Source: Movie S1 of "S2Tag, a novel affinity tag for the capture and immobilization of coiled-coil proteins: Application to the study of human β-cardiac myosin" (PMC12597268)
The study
The authors map the myosin S2 epitope of monoclonal antibody 10F12.3, insert it (S2Tag) into recombinant two-headed human β-cardiac heavy meromyosin (cHMM2.0), and test attachment to surfaces in motor assays. They also study S532P, a dilated cardiomyopathy mutation.

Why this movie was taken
It shows in vitro actin gliding assays with purified proteins, no cells. Bright lines are rhodamine-phalloidin-labelled actin filaments; myosin is unlabelled. Myosin is bound to nitrocellulose-coated coverslips carrying 10F12.3, all prepared at 10 µg/ml, with ATP present. Four panels: A (top left) WT cHMM2.0; B (top right) S532P cHMM2.0; C (bottom left) 50:50 mix of WT cHMM2.0 and chicken skeletal myosin; D (bottom right) skeletal myosin alone. A and B were recorded at 5 fps and are played 3x faster than recorded; C and D were recorded and played at 15 fps, so the rows have different time scales. Many file frames appear duplicated. No clock is printed. Scale bars 10 µm.

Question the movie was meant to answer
How do actin filaments behave on each antibody-attached myosin surface, and do the four surfaces differ?

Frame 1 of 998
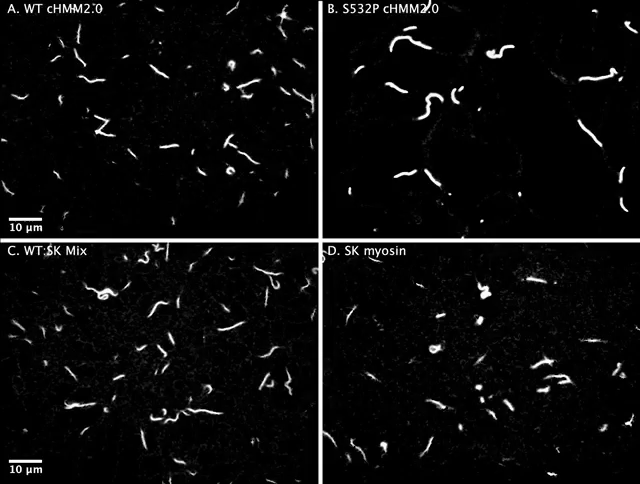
Each surface is a lawn of unlabelled two-headed myosin, held by antibody 10F12.3 gripping its S2 tail so that the heads stay free to reach actin. In such assays each head binds actin, releases phosphate and ADP as its lever arm swings, then detaches on binding new ATP. Because the motors are anchored, the filament moves instead, pointed end leading. Speed depends largely on how quickly heads let go, and steady travel needs enough active heads along each filament. Skeletal myosin is known to cycle faster than β-cardiac, so the mix asks which motor dominates when both pull the same filament. S532P lies in the motor domain, near the actin-binding region, and may alter force or speed.

All four surfaces already hold actin filaments, mostly a few micrometres long, close enough to the coverslip to image. Many are bent or coiled into small loops, as expected when heads hold or push a flexible filament at several points, though thermal bending before capture could do the same. Filaments on S532P look sharp and sparse, while several on skeletal myosin have smeared ends, perhaps loosely held segments or movement during exposure. One frame cannot show gliding, and filament number also depends on loading and field choice, so neither difference yet measures motor function.

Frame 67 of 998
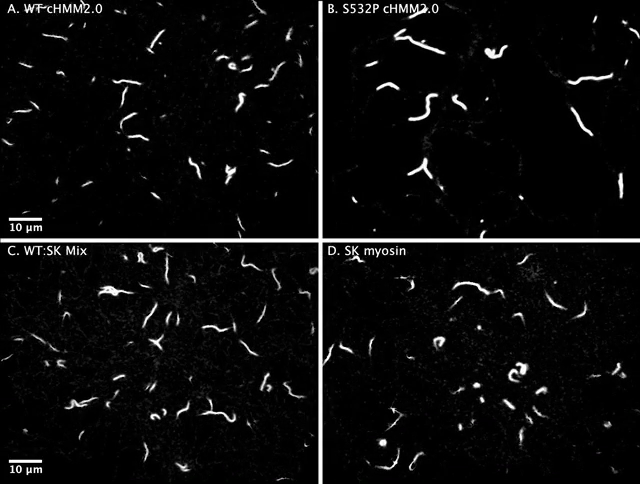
Myosin heads are now clearly driving actin on all four surfaces, so 10F12.3 holds the motors while leaving their heads free to cycle. Filaments travel along their own length and change shape. On WT the mobile ones cover about 10 µm, and the zigzag resolves into three crossing filaments that slide apart. S532P filaments mostly advance only 3 to 4 µm over the same period, so the mutant heads still work but move actin more slowly. Two of them, lying in line at the edge, glide head-on and slide over one another, so they have opposite polarity and the same motors carry each its own way.

Because the upper row is sped up threefold, skeletal myosin's lead is larger than it looks. There a compact tangle pays out into a long filament, while a neighbouring pair winds into a coil, as happens when rear heads keep pushing after the front is snagged. Several short filaments hardly move, perhaps held by inactive, ATP-insensitive heads.

Most filaments on the mix advance modestly. After the time correction they seem nearer to WT than to skeletal speed, probably because slowly detaching cardiac heads brake the faster motor.

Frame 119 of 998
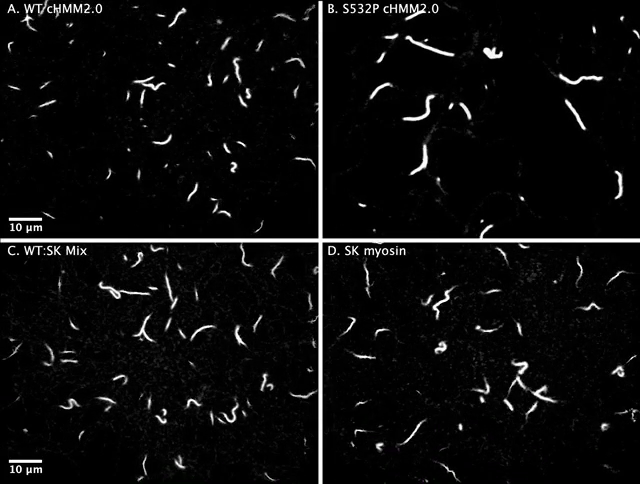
Skeletal heads now show how continuous pushing steers actin: the long arched filament slides more than 10 µm with its rear following the curve its front traced, so many heads probably confine it sideways while driving it forward. Its leading part then buckles into a zigzag, as expected if the front slows while heads behind keep pushing. The central coil releases one filament, tightens, then opens into a hook, while a nearby spiral stays in place and keeps reshaping, probably pinned at its front, so snags can be temporary.

S532P filaments keep gliding, mostly about 3 µm against roughly 8 µm for mobile WT filaments at the same playback rate, supporting slower travel. Arms of the Y-shaped cluster slide into line; they were separate filaments at the start, so the Y was a crossing rather than a branch. Likewise a short filament that had run onto a curved one slides off it again, leaving an arc, so this parting is two filaments crossing and not breakage.

The mix pays out its tangle and moves about 4 µm, still nearer WT once time-corrected, consistent with cardiac drag.

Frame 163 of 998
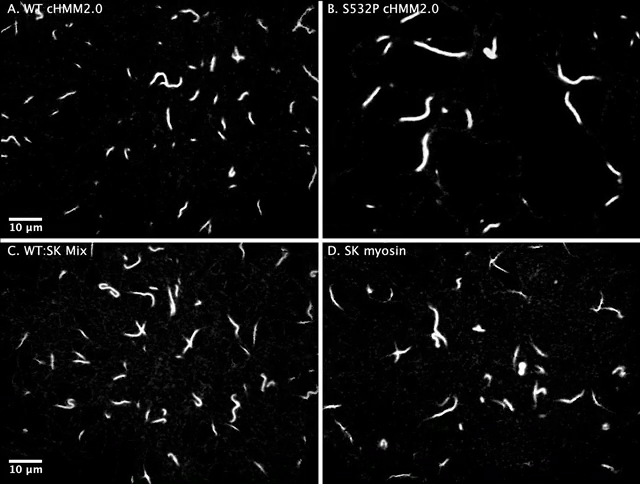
Skeletal heads are steering filaments into and over one another, because each filament answers only to the motors beneath it. A small arched filament glides across a straight one to form a cross, so neither blocks the other, and the zigzag filament runs into the tight coil. In the central group, one filament collapses within a few frames into a compact knot that stays put while neighbours move around it. Heads there are probably still pushing against a stuck front, and another filament shortens into a similar bright clump.

WT heads straighten a crescent filament and carry it about 7 µm, roughly 2 µm after time correction, against about 4 µm on the mix and 8 to 10 µm on skeletal myosin. The mix therefore lies in between, still consistent with cardiac drag.

S532P filaments mostly advance 1 to 4 µm, keeping their shapes. At the edge, the two filaments that met head-on finish sliding past each other and leave by opposite ends, so the arc they formed was overlap and not one filament breaking. On the mix, a looped filament parts from its straight section; that tangle already looked like several filaments, so separation is at least as likely as breakage under motor strain.

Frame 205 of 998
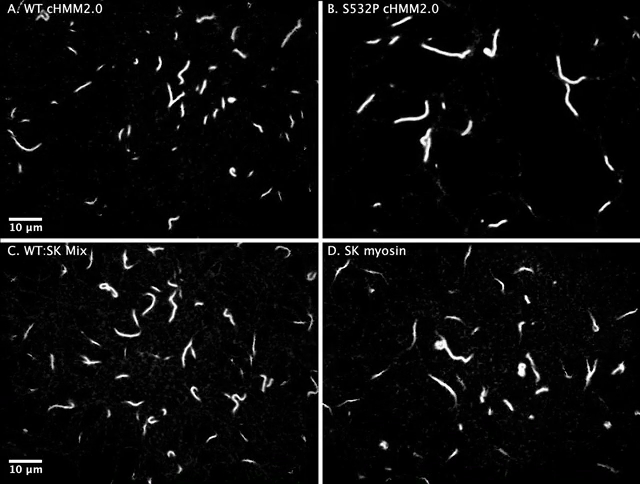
Skeletal heads now show that the filament, not the motor lawn, sets direction. The two crossing filaments slide apart in opposite senses over the same heads, as expected if each follows its own actin polarity, which also confirms they were overlapping rather than joined. The long filament that ran into the coil glides past it, drawing its tail after it by roughly 10 µm, while the coil stays in place and curls into a compact ring, so its snag is local. One bright clump unfolds into an arc, showing that some jams release, but the central knot remains stuck.

On WT, the arch proves to be overlapping actin too: a straight filament that had glided up beneath it slides out along its own line while the others travel on, so no break is needed. A small loop nearby stays pinned.

S532P filaments again advance only about 1 to 3 µm. One bunches at its leading end while its rear closes in, so the mutant heads still push hard enough to buckle actin. The mix remains intermediate, with one cross opening into a curve.

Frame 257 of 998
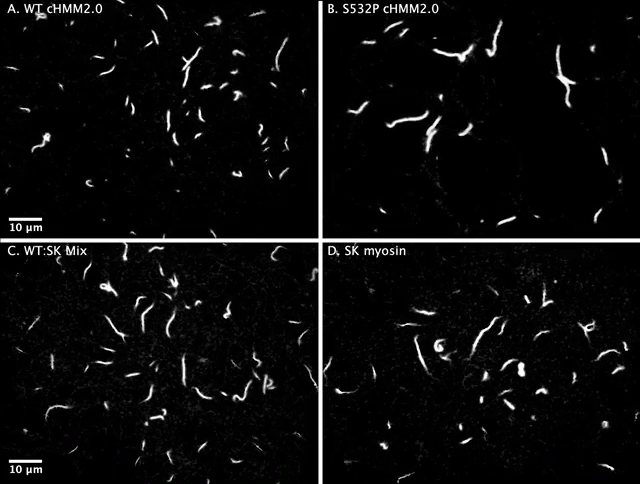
Skeletal heads finish pulling the long filament clear of the pinned coil. Its front sweeps through a turn, its rear follows, and the filament straightens after about 12 to 15 µm of travel. The coil stays behind and loosens into a hook, so it was a separate snagged filament. Beside the immobile knot, what looks like one filament folds, then resolves into an arc hugging the knot and a short piece gliding away. Two short filaments had only just met there end to end, so this is overlapping actin coming apart and not a break. The nearby V-shaped pair also parts in different directions.

WT heads drive the crescent filament forward until its leading part crumples into a tangle with the tail still trailing, as expected if the front snags while rear heads keep pushing.

S532P heads move most filaments only 2 to 3 µm, yet this is enough to open a looped cluster into straighter, side-by-side filaments and draw in an arm of the Y. On the mix, many filaments advance about 4 to 5 µm, still well below skeletal, while one tangle remains pinned.

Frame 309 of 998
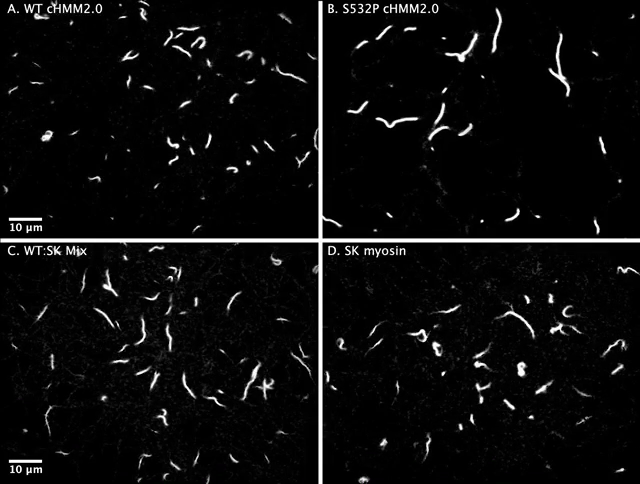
S532P heads show that they can guide actin as well as push it. A wavy filament slides about 4 µm while its bend stays put over the lawn and its front turns onto a new path. The filament is therefore passing through a fixed curve, probably held sideways by several attached heads, so slow travel here does not look like simple loss of contact. A hooked filament also straightens as its tail follows.

WT heads reel the trailing tail of the crumpled filament into a compact ring, supporting a snag at the front. In another part of the WT field, a Y-shaped cluster separates into independently gliding filaments, consistent with overlap.

Skeletal heads still drive faster travel, carrying the long filament over an arch by more than 10 µm. Another filament curls into a loop at its front, then partly opens. The arc leaves the knot, which stays stuck, while the older coil closes again, so its loosening was temporary.

On the mix, one loop unwinds and a wavy filament straightens as it advances, but the neighbouring tangle remains pinned.

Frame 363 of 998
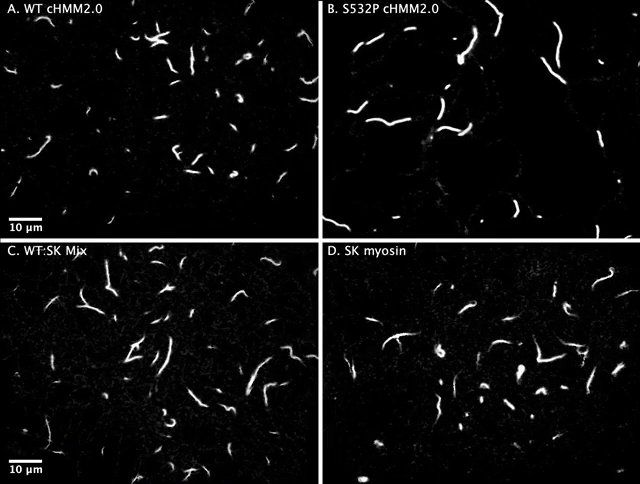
Heads on several surfaces are freeing jammed filaments, so many pins are reversible. The compact WT ring opens, and the filament leaves it as a roughly 10 µm length with a hook still at its rear. Probably a stuck contact let go or the front found fresh heads, letting pushing become travel again. On the mix, a star-shaped tangle likewise opens into a hooked filament. On skeletal myosin, an edge zigzag pays out into a smooth arc, although the central knot only changes shape.

Skeletal heads drive the long filament about 15 µm. Its front turns sharply and the rear feeds through the same corner, as expected if heads captured the leading tip in a new direction.

S532P heads separate the Y-shaped pair by about 3 to 4 µm, strengthening the overlap reading. The wavy filament slides about 3 µm through its fixed bend, but two nearby filaments barely move. Slow S532P averages could therefore mix slower gliding with stalled filaments.

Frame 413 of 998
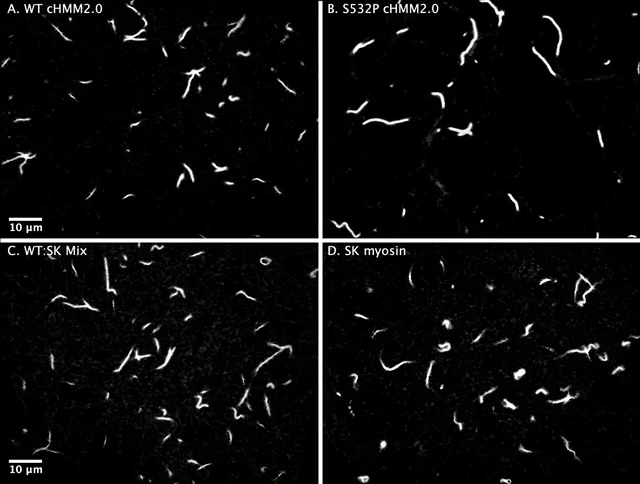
Skeletal heads are again sending whole filaments along the path set by the leading tip. One arched filament sweeps its front through about half a turn, and its rear follows the same curve over roughly 10 to 15 µm. The long filament finishes feeding through its corner and straightens, then its front folds beside a neighbouring cluster while the rear keeps arriving. A shorter filament glides toward the older coil but stops several micrometres short of it, and its rear quickly reels in until it is a compact clump. No other actin is visible where its front stopped, so inactive heads there are a likelier cause than collision.

S532P filaments now separate more clearly into movers and stalled ones: one turns its tip into a hook and others advance about 2 to 4 µm, while two stay in place. An entering filament buckles into a zigzag, so mutant heads still generate compressive force.

WT filaments travel, cross and regroup. On the mix, a crescent curls into a closed ring and the triangular tangle opens, but two straight filaments hardly move, so stalling is not unique to S532P.

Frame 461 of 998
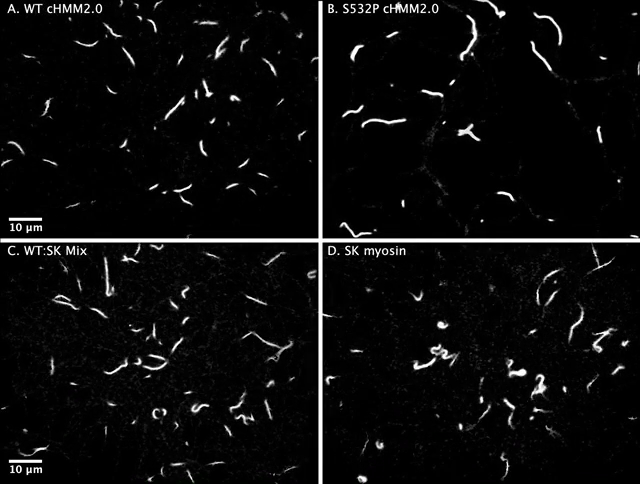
Skeletal heads now feed more actin into existing jams, which strengthens the idea of persistent local obstacles. The arched filament runs into the small coil; a neighbouring filament joins them, and the front loops up while the tail keeps arriving. That fits rear heads pushing against a snag, though whether inactive heads or the trapped actin itself cause it is unclear. At the older knot, another filament arrives and a hook then projects from the far side, so some actin may still pass. The triangular loop instead separates into filaments that glide apart along curved paths, so it was probably mostly overlap.

WT heads disperse the star-shaped cluster into independently moving filaments. On the mix, one filament curls into a ring as an older ring disappears, while a long straight filament barely moves.

S532P heads open the hooked filament and lengthen the front of the zigzag, but most shifts remain 1 to 3 µm. The arc advances about 3 µm and its straight neighbour less, so speed varies between filaments.

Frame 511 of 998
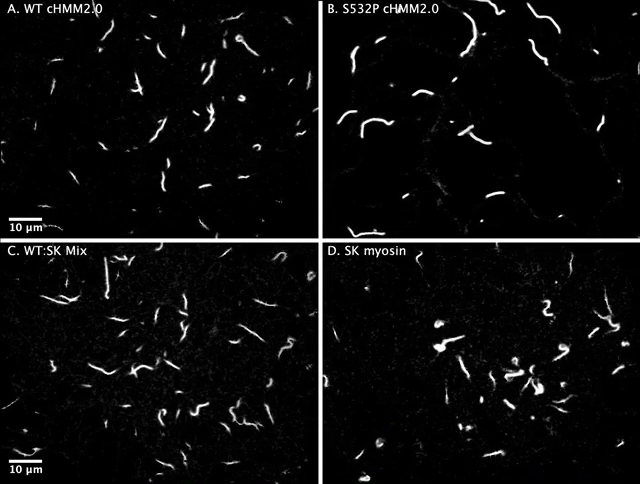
Skeletal heads partly clear the jam they had been feeding. One filament leaves the cluster around the small coil, first as an arch and then as a nearly straight length gliding away, while the actin left behind condenses into a bright clump with one projecting arm. The trap therefore holds some filaments and not others, more like a few stuck contacts than a wholly dead patch. New snags also form. What looks like one large crescent is two filaments gliding in file, with a gap between them. The one in front slows, the follower closes in and bends, and together they make a tight S. A neighbour glides forward until its front curls into a hook, consistent with rear heads still pushing.

S532P heads slide the Y-shaped cluster into two distinct filaments, again overlap rather than branching, and turn another filament's tip through a sharp corner over about 4 µm, with the body following.

WT filaments keep dispersing. On the mix, the ring opens into a hook and the oval loop comes apart, while the long straight filament remains stalled.

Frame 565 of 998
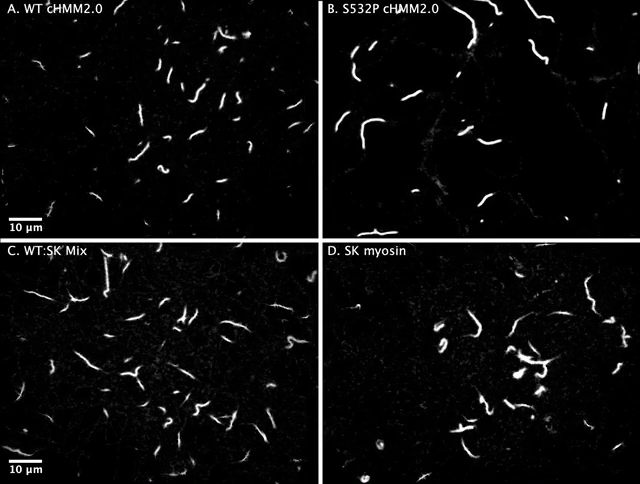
Skeletal heads now resolve two jams. The tight S separates into two pieces that glide off in different directions; these are the two filaments that had been gliding in file before they met, so the S was a collision, with no sign of breakage. The bright clump pays out its arm until it leaves as a free crescent, with only a small ring behind, so that trap was mostly one releasable filament. The neighbouring hook straightens and heads back into the central knot; it now looks more like a U-turn at the front than the snag I suggested. Another filament advances more than 10 µm, then its leading part buckles.

S532P heads feed a bent filament about 3 µm through its fixed corner and draw the crossed pair apart, again guiding actin slowly but continuously.

A WT filament curls into a tight loop while others travel freely. On the mix, clustered filaments separate, the hook closes back into a ring, and the long straight filament stays stalled.

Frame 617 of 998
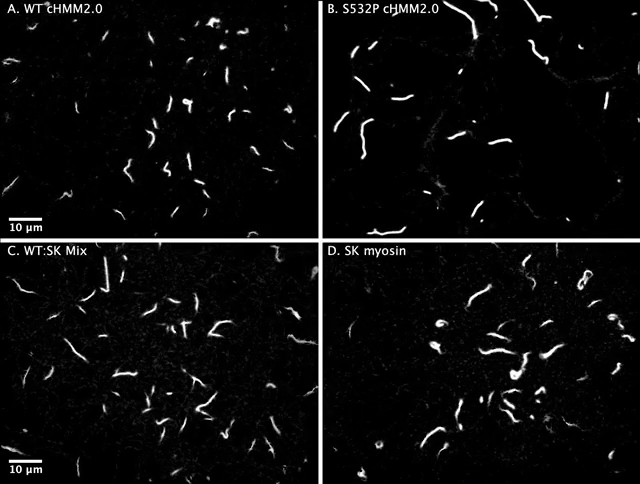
Skeletal heads now pull apart most of the central jam. One filament slides out to one side, another shortens into a bright clump and then re-extends away, and only the compact knot stays put, now joined by an arm. The pile-up was therefore mostly overlapping traffic around a small stuck core, not a large dead zone. The nearby crossed filaments also part cleanly, while a wavy one feeds through tight bends and straightens again as a thin separate filament slides past it and away. Elsewhere a filament's tip hooks, then winds into a growing double loop as its rear keeps arriving, fitting a snagged front. The large crescent instead bends sharply and straightens along a new heading, so its tip kept moving.

S532P heads feed the L-shaped filament another 3 µm through its corner and move others about 3 to 4 µm, but several remain stalled.

WT heads wind one filament into a ring with a tail. On the mix, the ring opens and the Y-shaped cluster separates, but the long straight filament stays stuck.

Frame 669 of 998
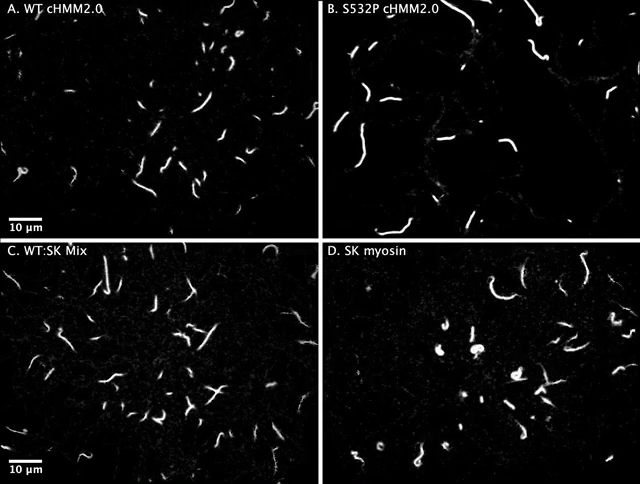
Skeletal heads give two filaments a similar start but opposite outcomes. Both bend into a hook at the leading end. In one, the tip turns back and the body follows through a U-turn into a free crescent; in the other, the rear keeps arriving until the filament packs into a bright coil that stays put. The difference is probably whether the tip finds working heads or catches on a stuck contact, though a collision is also possible. The earlier double loop unwinds into a filament about 10 µm long that glides off, so its suspected snag was at most temporary. The central knot persists while its arm draws in.

WT heads open one ring into a straight, moving filament and wind another into a new loop with a tail. S532P heads pull the L-shaped filament about 3 µm through its corner until it is nearly straight and bend two other filaments at their ends, while several stay stalled. On the mix, filaments again shift modestly, and the long straight one remains stuck.

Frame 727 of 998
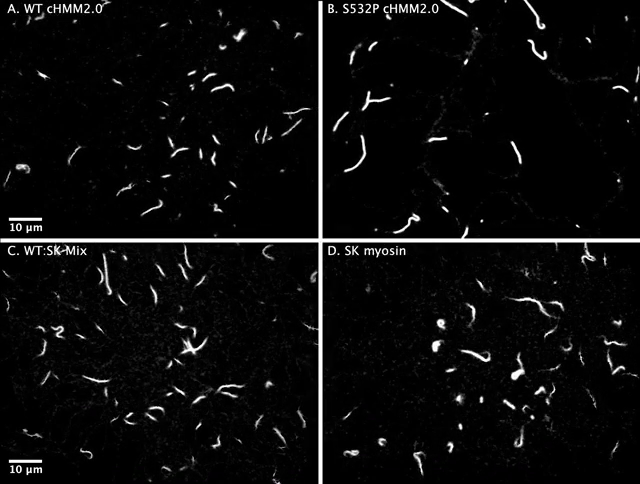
Skeletal heads release the tightly packed coil, so the catch I suggested at its tip was only temporary. A thin piece emerges first and leaves, either a second filament or a broken end; the coil then loosens into an S and a loop, and pays out as a nearly straight length of roughly 10 µm with a hook at one end. Probably a stuck contact let go and heads along the filament began moving it again. The nearby crescent straightens and runs up to a neighbour almost end to end, so the pair briefly looks like one very long filament. A small bright piece at its rear comes away and glides off, either a second filament or a broken end. The central knot briefly opens but compacts again, and several short pieces stay fixed.

S532P heads clear the L-shaped filament's rear from its old corner while its front turns onto a new curve, and carry another bent filament around its corner until it is straight. An arc and its neighbour both glide about 3 µm until they meet in a Y, while a filament beside them stays stalled. Another front turns into a hook.

WT filaments keep rearranging around a persistent ring. On the mix, several filaments converge into a star-shaped overlap, while the long straight filament remains stuck.

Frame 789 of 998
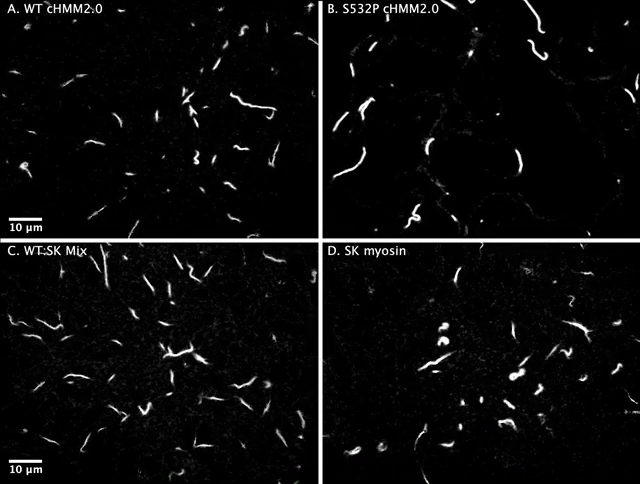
Skeletal heads complete the release of the coiled filament. It glides about 13 µm with its free end leading, and the hook trails behind and straightens as it follows, so the hook was leftover bend at the rear rather than a snagged front. At the central knot, the projecting arm detaches and travels away as its own filament while another glides up to touch the knot, so actin visits and leaves this core without clearing it. The long filament near the edge becomes a three-armed Y, then a V, and parts into a thin piece and a thicker one. Three arms need a second filament, so overlapping filaments sliding apart is more likely than a break. Several short pieces stay fixed.

S532P heads steer two filaments around bends over about 4 µm and draw in the arm of the Y. Another filament crumples as its rear closes in, while several remain stalled.

The WT ring tightens into a smaller clump with a tail. The mix's star opens into an elongated chain, supporting overlap. Its long straight filament finally yields: the hook that held its rear straightens and that end slides about 2 µm, as if a pinning contact let go.

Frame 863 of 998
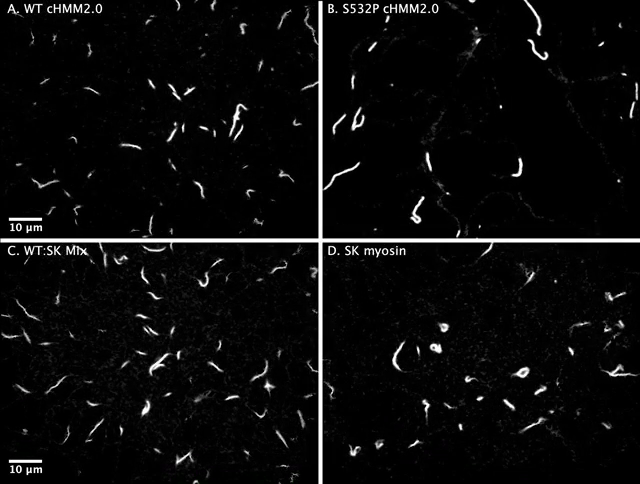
Skeletal heads still let the leading tip choose the route. The filament freed from the coil sweeps its front through about half a turn into a broad crescent, with the body following over roughly 12 to 15 µm. A thin filament separates from its rear, either a broken end or an overlapping neighbour. At the central knot, the visiting filament slides past and leaves while the knot opens into a ring but stays put, again more like a small trapped core than a dead patch. The nearby hook pays out nearly straight, yet two small coils and several short pieces remain fixed.

WT heads finally release the persistent ring as a free, wavy filament, so that trap was reversible. The long wavy filament folds up, then re-extends on a new heading.

S532P heads advance mobile filaments about 3 to 5 µm. One curls into a teardrop loop and another hooks at its end, while the S-shaped one stays stalled. On the mix, the long filament that had been held by its rear now slides out of the field by about 6 µm, roughly 2.6 µm/s and as fast as its mobile neighbours, so a local contact and not weak motors had stopped it. The central chain breaks up into gliding pieces, while some straight filaments hardly move.

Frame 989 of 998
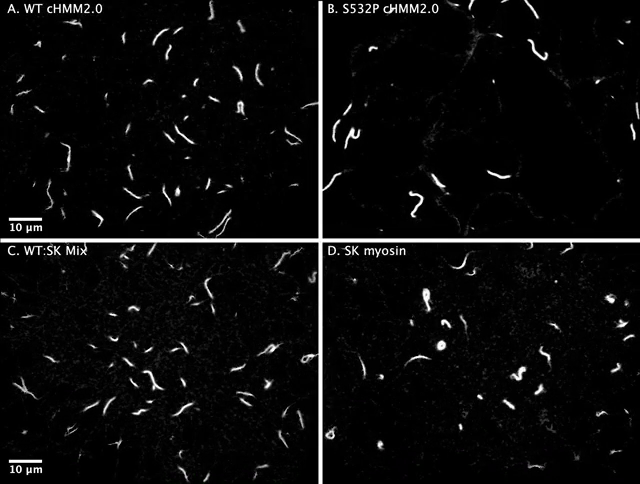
Skeletal heads keep cycling filaments between travel and jamming. The broad crescent crumples, re-extends about 10 µm further on, then winds its front into a teardrop loop with a trailing tail. Of the coils I called fixed, one opens into a hook and the other unfolds and recoils, while the compact core and several short pieces stay put, probably on persistent stuck contacts.

WT heads pull one filament out of the central cluster; it straightens and glides away as its partner coils into a figure of eight, then opens to a hairpin. On the mix, a hooked filament closes into a ring, then feeds out on a new heading, so this ring was a tight turn rather than a lasting snag.

S532P heads draw the hooked filament roughly 7 µm through its corner over this longer interval and open the teardrop into a zigzag; the S-shaped filament barely moves. Overall, all four lawns move actin: skeletal fastest, S532P apparently slower than WT, and the mix well below skeletal. Measuring these differences needs tracked speeds, with stalled filaments counted separately.

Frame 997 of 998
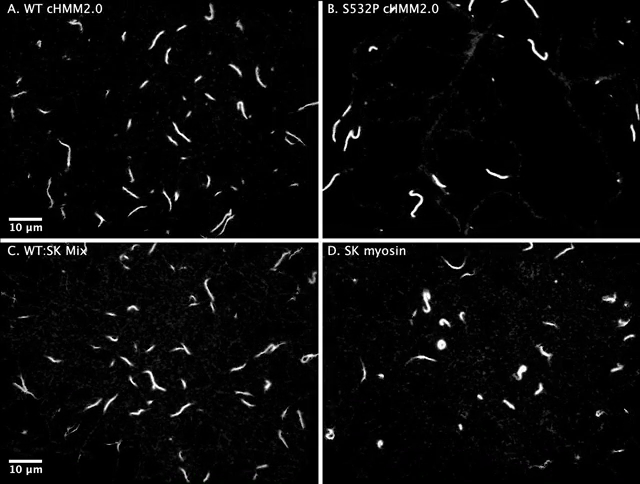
Skeletal heads are still steering and bending actin in these last few frames. One crescent advances about 3 µm, its leading end extending the curve into a U as the rear follows. A thin filament beside the small hook shortens and curls at one end, as expected if its front slows while heads behind keep pushing. The teardrop loop empties toward its tail, which bends into a hook. That end may therefore be the true front rather than the trailing tail I described, though a rebounding snag is possible. The compact ring core stays put.

WT heads feed the hairpin out into a hook and straighten a small arched filament, with shifts of about 1 to 2 µm, less than 1 µm after time correction. S532P filaments move under 1 µm and keep their shapes. Most mix filaments shift about 1 µm. The interval is too short to rank speeds, but it fits the earlier contrasts and shows motors still cycling at the end.

